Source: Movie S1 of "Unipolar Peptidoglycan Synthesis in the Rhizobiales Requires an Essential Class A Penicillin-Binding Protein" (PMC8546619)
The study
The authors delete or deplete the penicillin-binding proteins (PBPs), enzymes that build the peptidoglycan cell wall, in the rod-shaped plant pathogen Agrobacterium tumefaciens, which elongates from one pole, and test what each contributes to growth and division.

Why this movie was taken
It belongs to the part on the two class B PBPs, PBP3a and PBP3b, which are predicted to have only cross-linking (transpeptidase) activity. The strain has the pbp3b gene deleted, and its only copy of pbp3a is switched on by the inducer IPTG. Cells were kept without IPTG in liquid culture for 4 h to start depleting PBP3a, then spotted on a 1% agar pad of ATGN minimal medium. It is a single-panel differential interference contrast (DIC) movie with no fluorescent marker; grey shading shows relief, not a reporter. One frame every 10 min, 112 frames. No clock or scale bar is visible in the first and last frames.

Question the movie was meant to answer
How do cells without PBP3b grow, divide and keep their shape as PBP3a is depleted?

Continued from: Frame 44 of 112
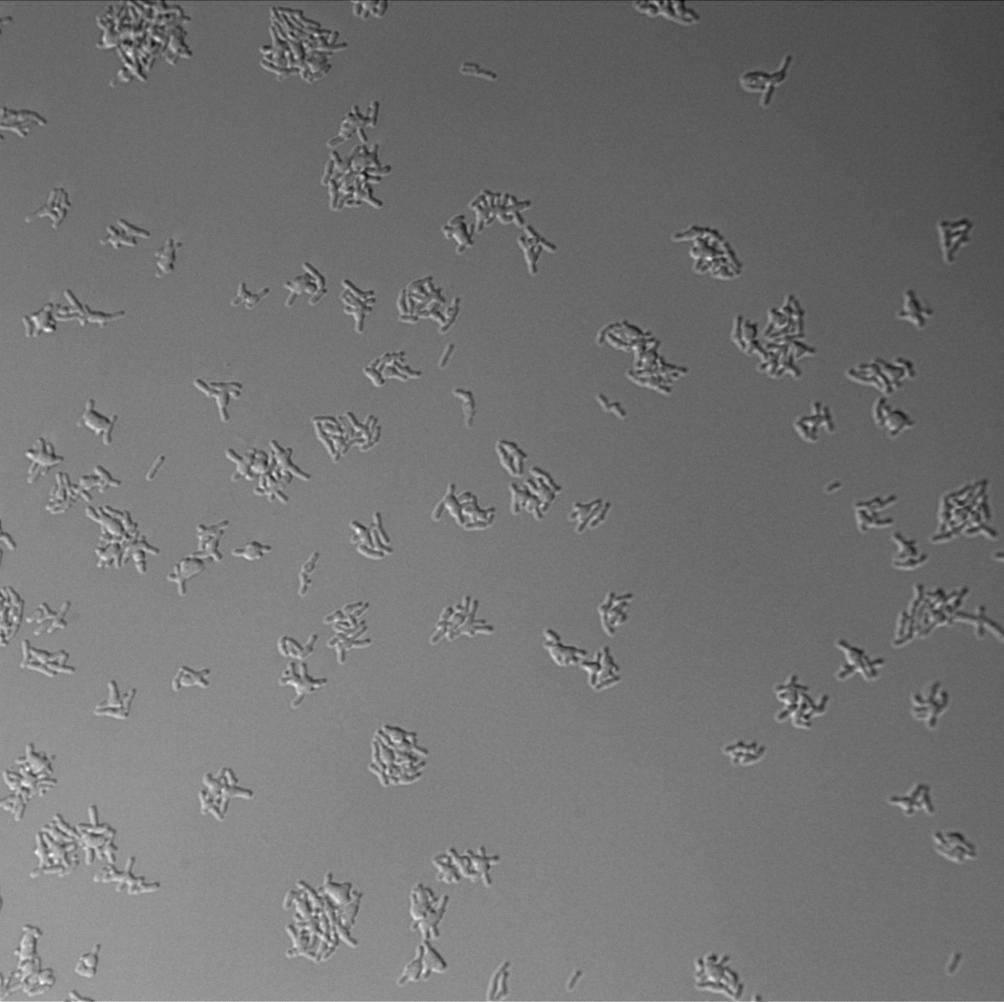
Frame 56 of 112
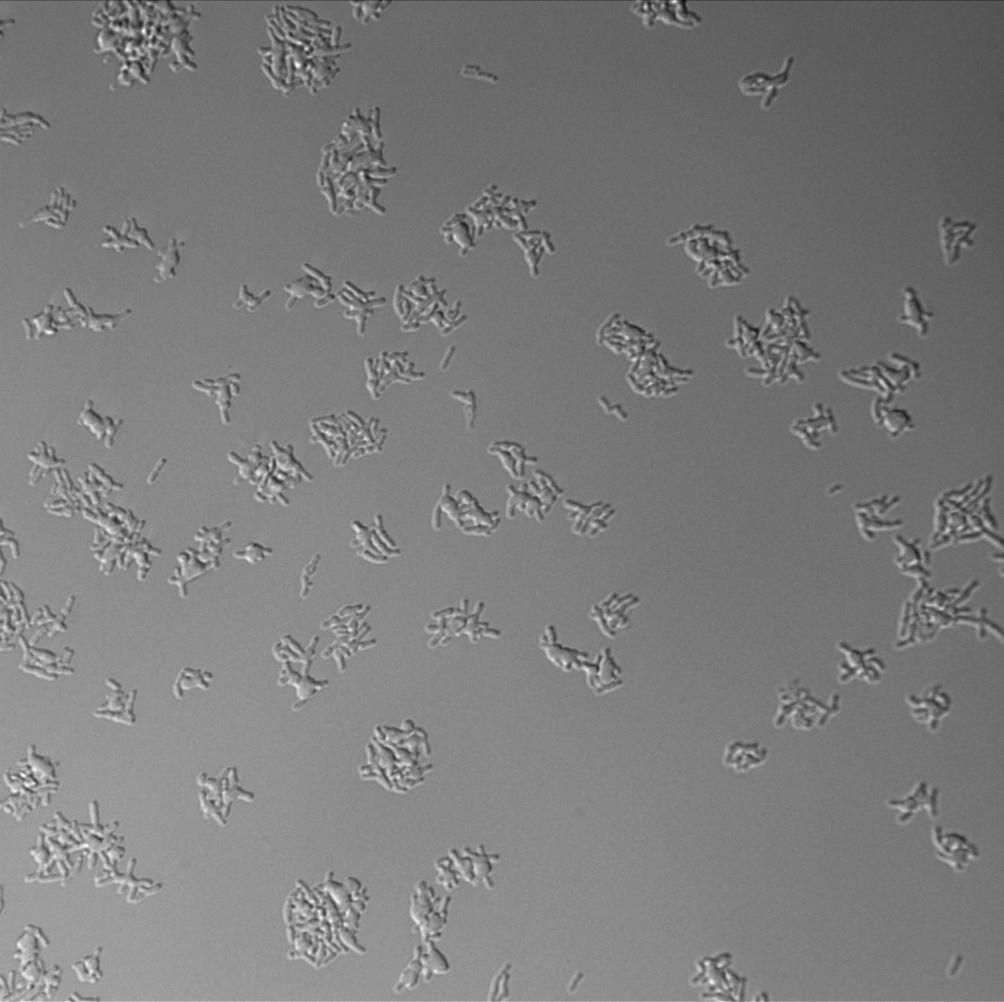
Blocked cells keep starting outgrowths, even from bodies that have already lost their rod shape. The swollen, several-armed cell near the bottom left corner gains further short tips. The small curled cell at lower left also gains stubs, and the compact round cluster below centre pushes a blunt knob from its rim. Swelling therefore does not end local wall synthesis, and new zones, perhaps failed division sites or new poles, probably form on the rounded surface.

One wall now fails. At the upper edge of a small branched group at lower right, a branched cell that had kept full relief loses about half of it within a single 10-minute step, midway through the interval, and stays pale beside sharp neighbours. This is probably lysis, with the cytoplasm escaping through a breach that leaves the branched envelope in place.

Turgor probably continues to widen weak junctions: the cross near the right edge thickens into a broad body with short arms. By contrast, the bulbous cell near the upper right hardly changes over two hours, so growth there has slowed or stalled. A closed pair just above centre opens into splayed arms, through late separation or growth pushing attached branches apart. Clusters at left merge as biomass rises.

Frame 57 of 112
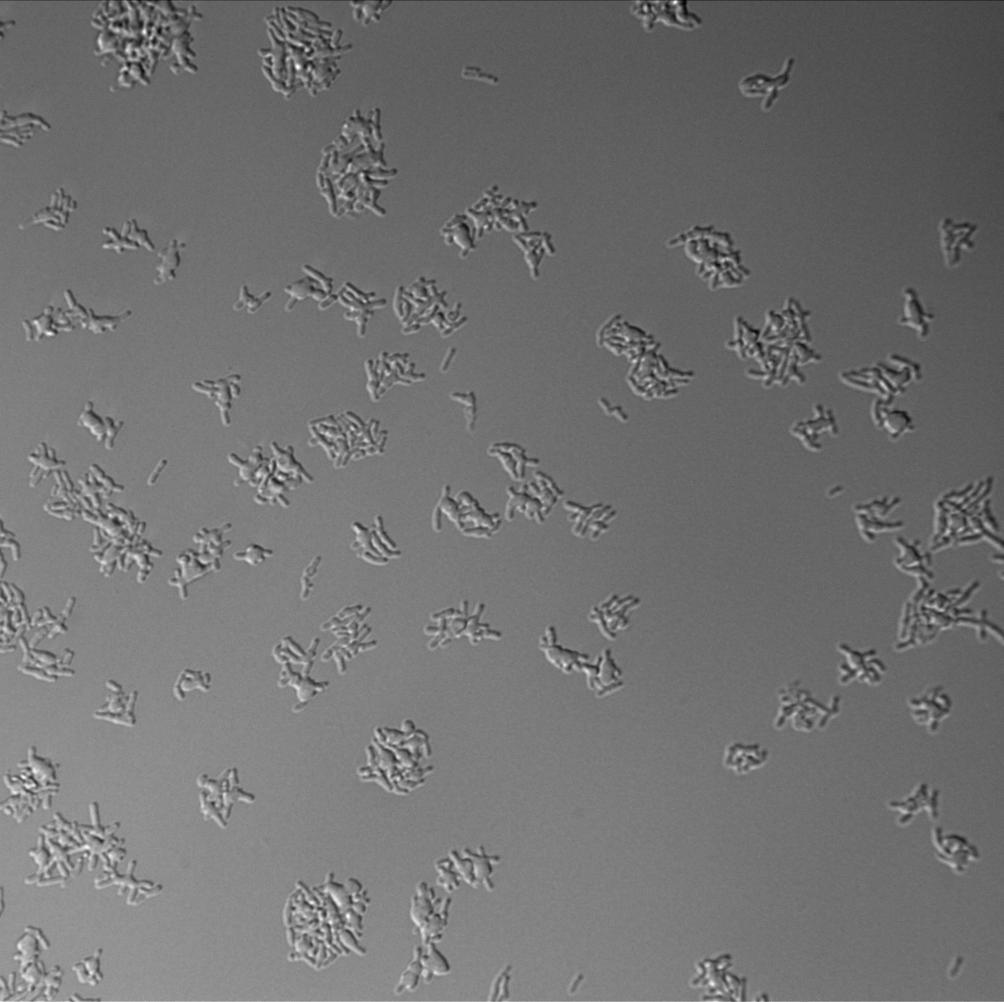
The population does not visibly change over these 10 minutes: the branched cells keep their arms, the swollen junctions keep their outlines, and no cell clearly divides or lyses. The many-armed star at lower left and the cross beside it have the same arms at nearly the same lengths, and the stubby bulb near the bottom left corner gains no new outgrowth. The small offsets are shared across neighbouring cells, so they reflect field drift rather than growth or separation.

This stillness does not show that wall synthesis has stopped. At a doubling time of a few hours, a cell would add only a few percent of its length in 10 minutes, too little to resolve here. It does show that the swelling is gradual: the bulbs are not ballooning toward rupture, so their walls, though probably under-cross-linked, still hold turgor on this timescale.

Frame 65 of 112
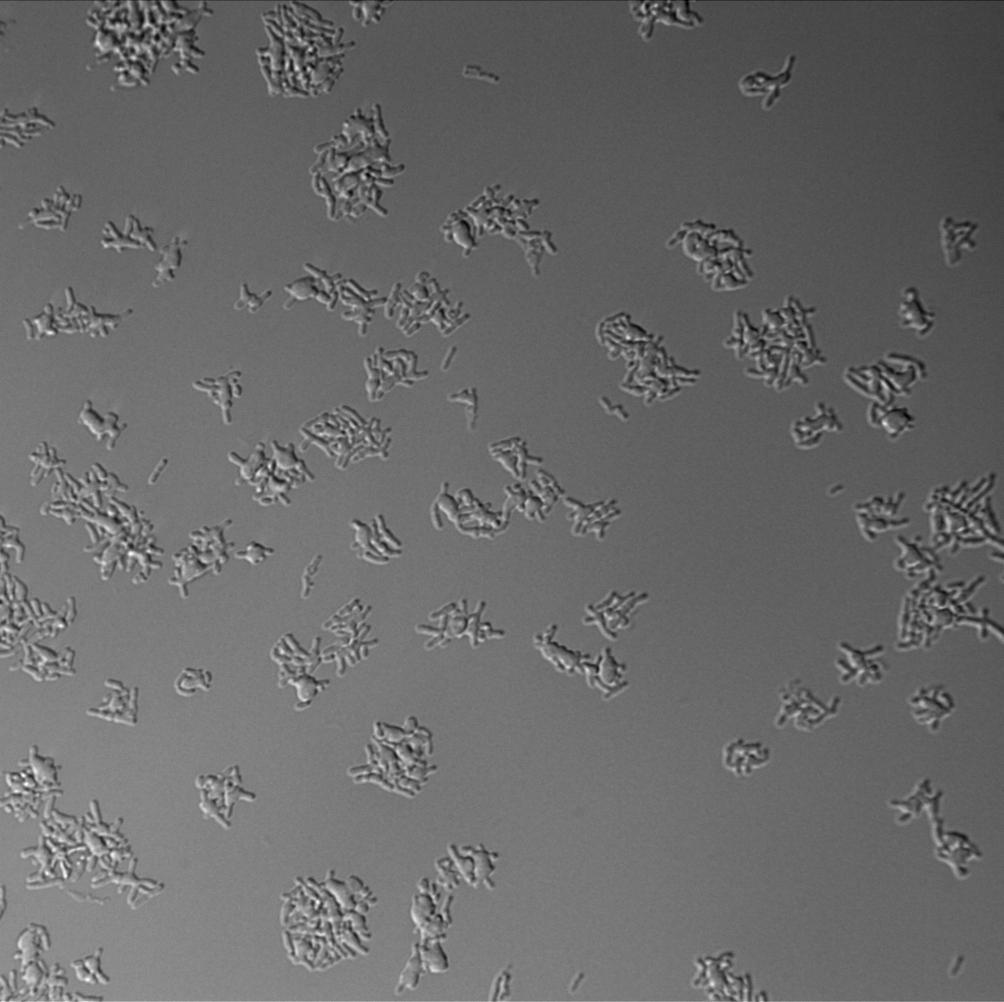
Wall addition and loss of rod shape now run together in the same cells. The many-armed cell below centre stretches its side arms outward at about rod width while its hub rounds up. Bulbs also become rounder in the cluster at upper right, at the left end of the arched group above centre, and at the base of the paired group at lower left. Probably under-cross-linked junctions keep yielding to turgor while new ends still form cylinders.

Continued growth also closes gaps. Near the lower right edge, an arm bridges two branched cells that had been separate, and the small curled cell at lower left bends almost into a ring. I see no clear completed division.

Another wall fails, this time slowly. At the right end of the arched group, a swollen branched cell loses its relief step by step over the second half of the interval while a rod touching it stays sharp, so it is probably leaking cytoplasm through a small breach rather than bursting. Beside the star-shaped group at lower left, a faint streak appears within one 10-minute step about halfway through and persists, part smooth flap and part chain of small beads. It is probably envelope or contents released by a cell in that colony, though DIC cannot identify it. The bulb near the upper right changes little, and the inert rods remain unchanged.

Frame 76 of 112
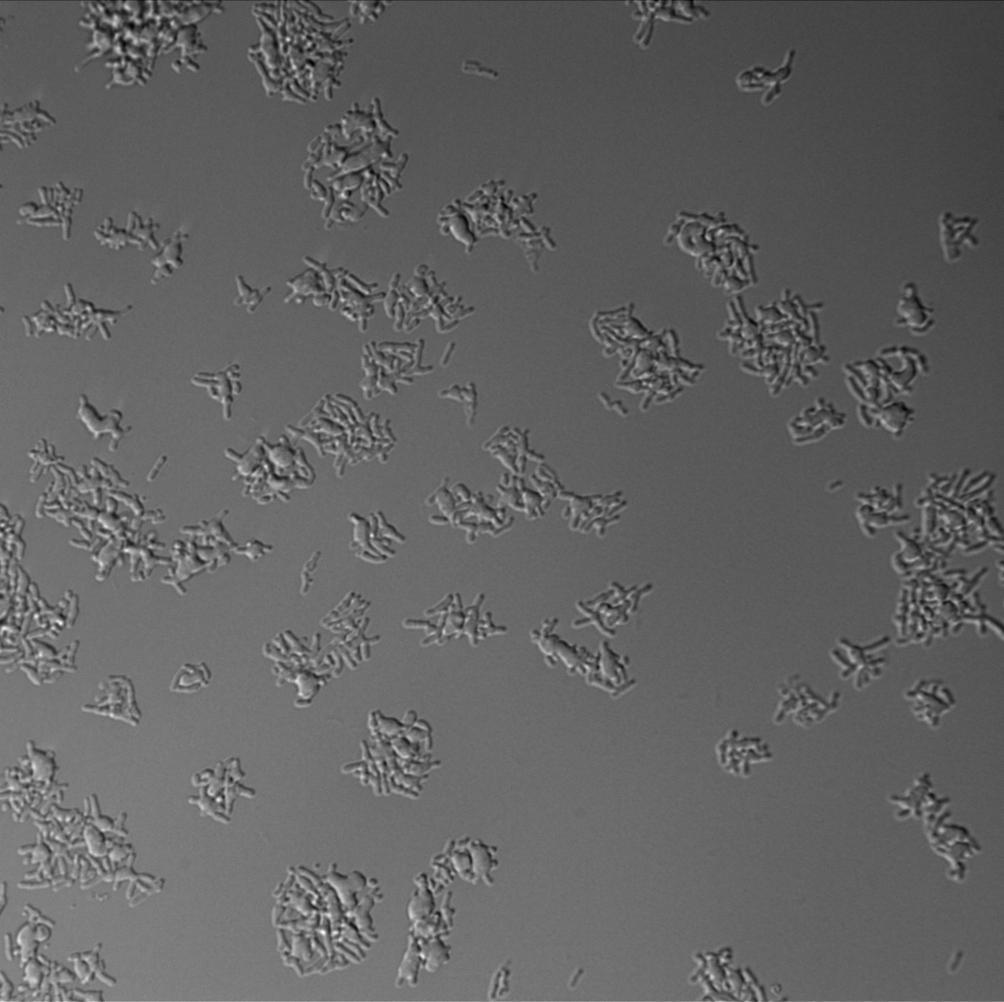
Swelling now spreads into larger colonies while cylinder growth continues at many free ends. Bulbs enlarge in the upper-right cluster, at the left end of the arched group and in the star-shaped group at lower left. The cluster above centre-left opens around several broad, smooth cell bodies. Probably more lineages have diluted their PBP3a too far, so weakly cross-linked division sites yield to turgor. Meanwhile, the many-armed cell below centre extends its arms at about rod width, the curled cell at lower left closes into a ring-like outline, and clusters near the right edge merge.

Lysis goes on one cell at a time. In the star-shaped group at lower left, a spoked, branched cell loses nearly half its relief within 10 minutes and stays pale. The streak beside that group breaks in two: its smooth part rounds up into a small, thin-edged flap and then vanishes, as a closed membrane piece might, while the beaded part stays in place. Beside the large bulb at the bottom left corner, a smooth round body appears and enlarges; it could be a bleb or another swelling branch. Most bulbs remain intact, the ghost in the arched group does not recover, and the upper-right bulbous cell and inert rods barely change.

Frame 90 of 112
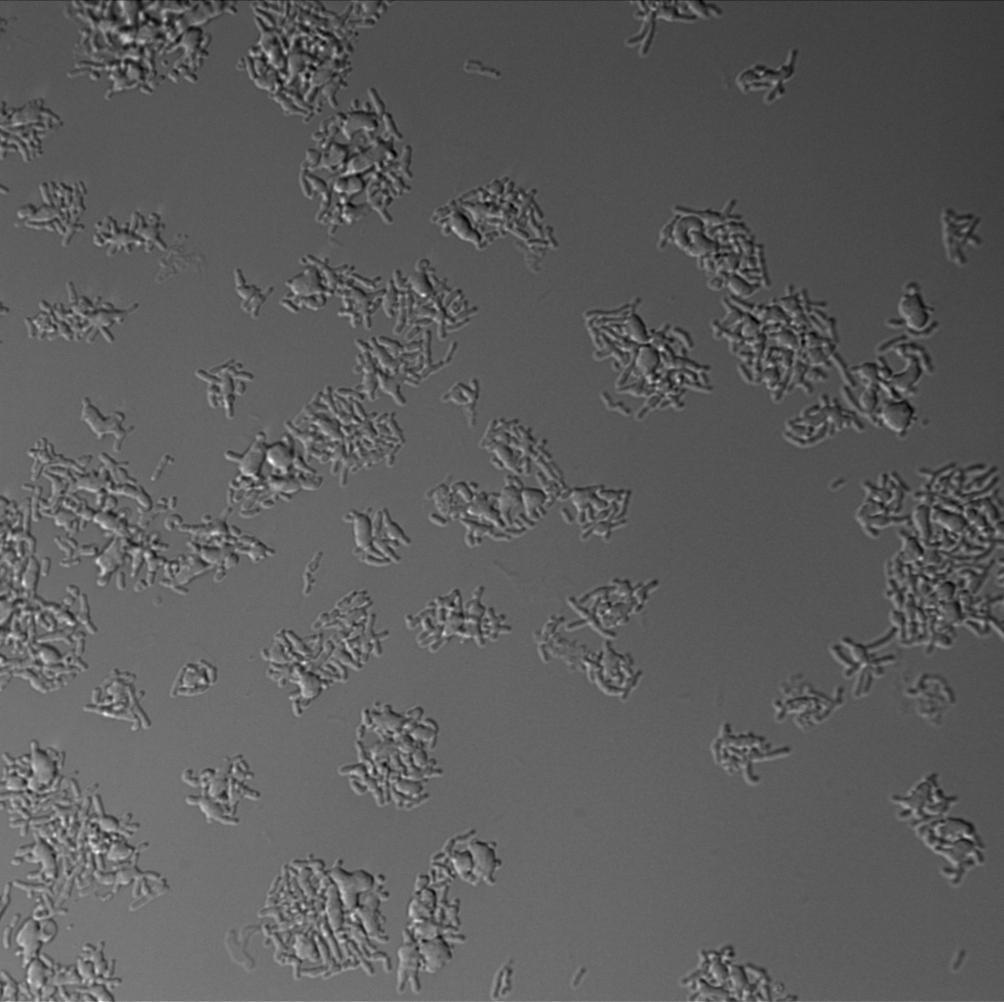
Lysis now becomes frequent, and misshapen walls fail abruptly. At upper left, a broad branched cell beside a small cluster keeps full relief until it collapses into granular debris within a single 10-minute step. Below and right of centre, a broad, knobbly body in a paired group turns into a low-relief ghost over about 20 minutes, trailing a fine thread as it starts to fade, and soon afterwards part of a compact clump near the right edge does so within 10. Neighbours stay sharp, so the loss of DIC relief probably reflects escaped cytoplasm rather than defocus. Gradual widening can thus end suddenly, probably when too few cross-links bear the load or wall-cutting enzymes open a weak spot.

From the left rim of the big bottom cluster, a thin-edged, lobed sac on a narrow stalk appears within one 10-minute step and then persists. It is probably envelope, perhaps membrane, squeezed out through a local breach in the wall, though DIC cannot identify it.

Survivors still build wall. Bulbs enlarge near the right edge, while a compact cluster at lower right sends out long, roughly rod-width arms. Cylinder growth therefore persists alongside junction failure. The bulbous cell at upper right changes little, so a misshapen body alone does not predict imminent lysis.

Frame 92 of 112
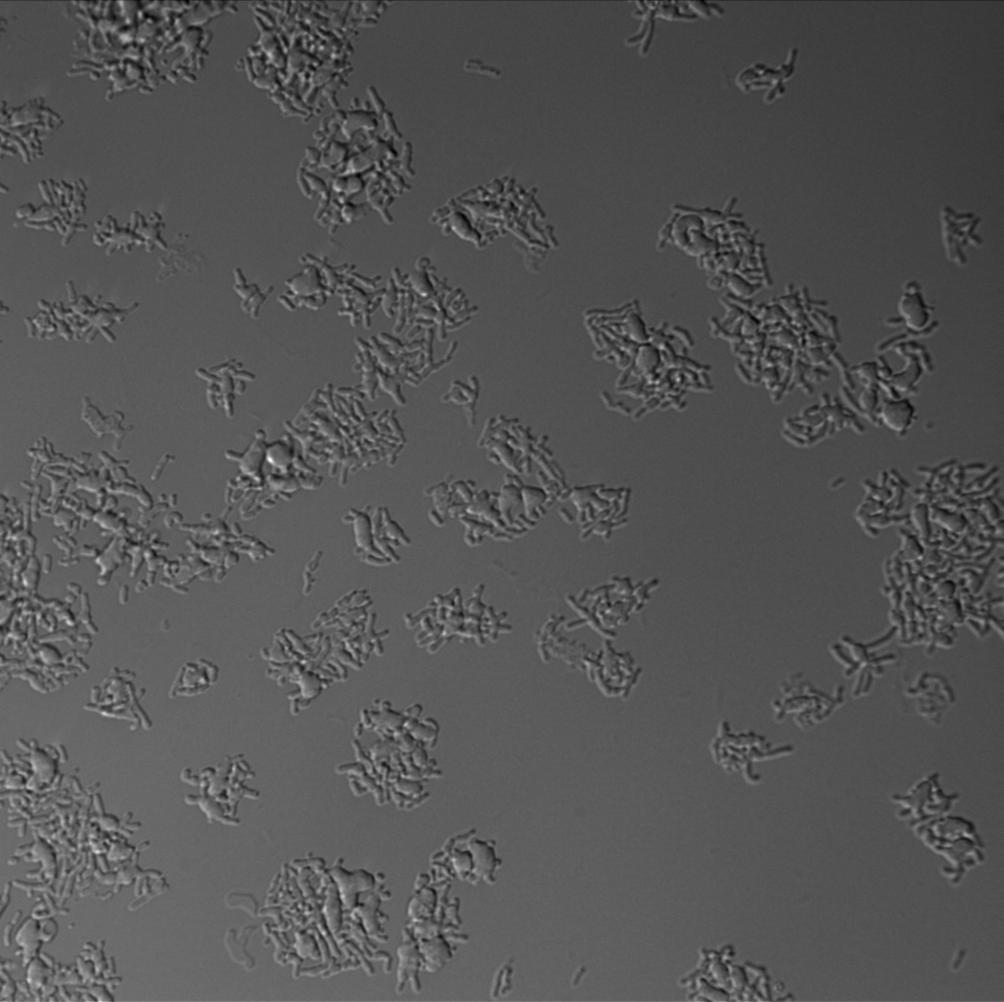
Lysis continues, now in an isolated cell rather than a crowded cluster. The stubby branched cell near the left edge, above the large spread-out group, loses most of its relief over these 20 minutes but keeps its branched outline. It has probably leaked its cytoplasm through a local breach and left an emptied envelope, unlike the cell at upper left that broke into granules. It was lumpy but not ballooned, so a weak spot at a junction may be enough; failure does not require a very large bulb.

Beside the big bottom cluster, a second faint, thin-edged loop appears within the first 10 minutes next to the existing wisp and persists. Envelope or contents released from a burst cell would fit, though DIC cannot identify it.

The earlier ghosts show no recovery, as expected after lysis. Most other branched cells and bulbs, including the bulbous cell at upper right, keep their relief, so failure is happening cell by cell. Growth is too slow to resolve here.

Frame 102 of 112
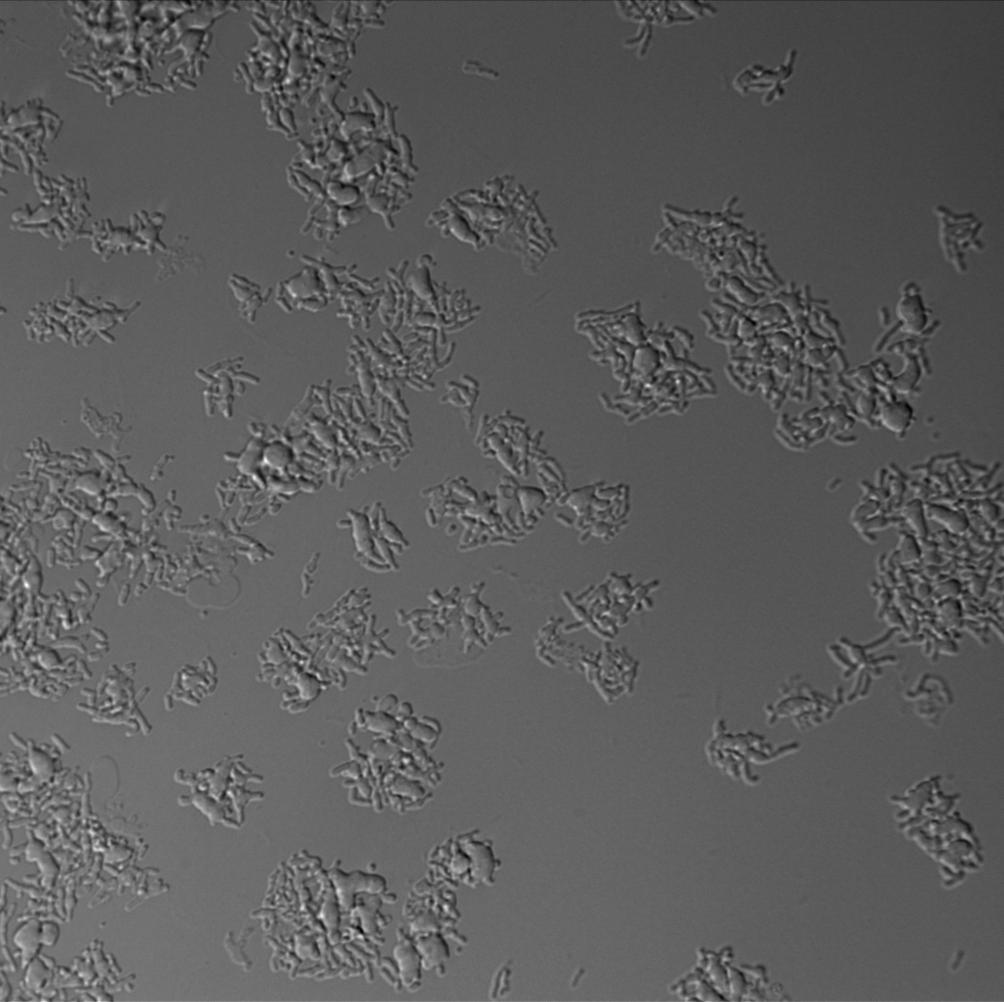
Lysis now spreads through the colonies, reaching very large bulbs as well as knobbly branched cells. In the upper-right cluster, the big round bulb fades into a flat, low-relief patch over about an hour, a slow leak, whereas part of the arched group above centre loses its relief within one or two frames at the end of the interval.

Thin-edged loops mark the sudden breaches. Above the lower-left colony, a loop appears in the same 10-minute step in which a swollen branched cell there loses its relief; below a branched group left of centre, a broad loop likewise appears as the cell above it goes pale. Beside the large spread-out group at left, a small round body sits almost unchanged for about 40 minutes, then gives way to a large loop as the adjoining cells lose relief, and the loop keeps widening. These loops are probably envelope, perhaps membrane, driven through wall breaches with little cytoplasm inside, or the edge of spilled contents; DIC cannot identify them. The second loop beside the bottom cluster fades within about the first 40 minutes.

Survivors keep growing without regaining rod shape: round bulbs enlarge on the rim of the compact cluster below centre, and the top clusters merge. Biomass gain and death therefore proceed side by side, probably reflecting local differences in wall strength. The bulbous cell at upper right still holds its shape.

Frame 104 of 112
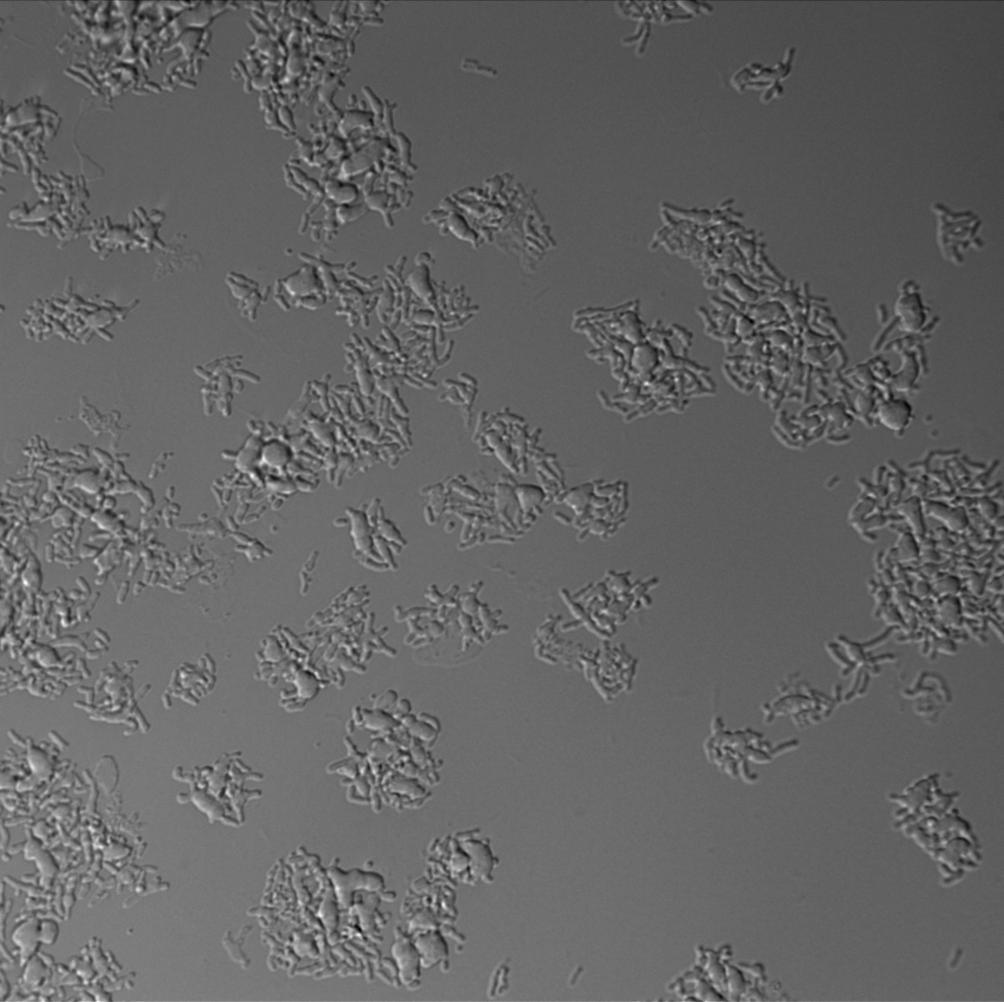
The material released by broken cells now fails in turn. The large thin-edged loop beside the spread-out group at left widens a little further over the first 10 minutes, then is gone by the next frame, leaving only faint fragments. Expansion followed by abrupt loss fits a closed, osmotically swollen envelope, probably membrane without enough wall to restrain it, that finally ruptured; a loose strand would more likely drift or fold. The loop above the lower-left colony instead becomes narrower and more sharply outlined, perhaps by leaking or tightening, while the one below the branched group left of centre persists.

Fresh breaches probably continue: a new thin, curved thread appears beside the upper-left clusters by the end of the interval, cells in the left part of the central cluster lose relief, and the failed part of the arched group fades further, as expected if cytoplasm escapes. Most bulbs, including those on the compact cluster below centre and the bulbous cell at upper right, stay intact, and growth is too slow to resolve over these 20 minutes.

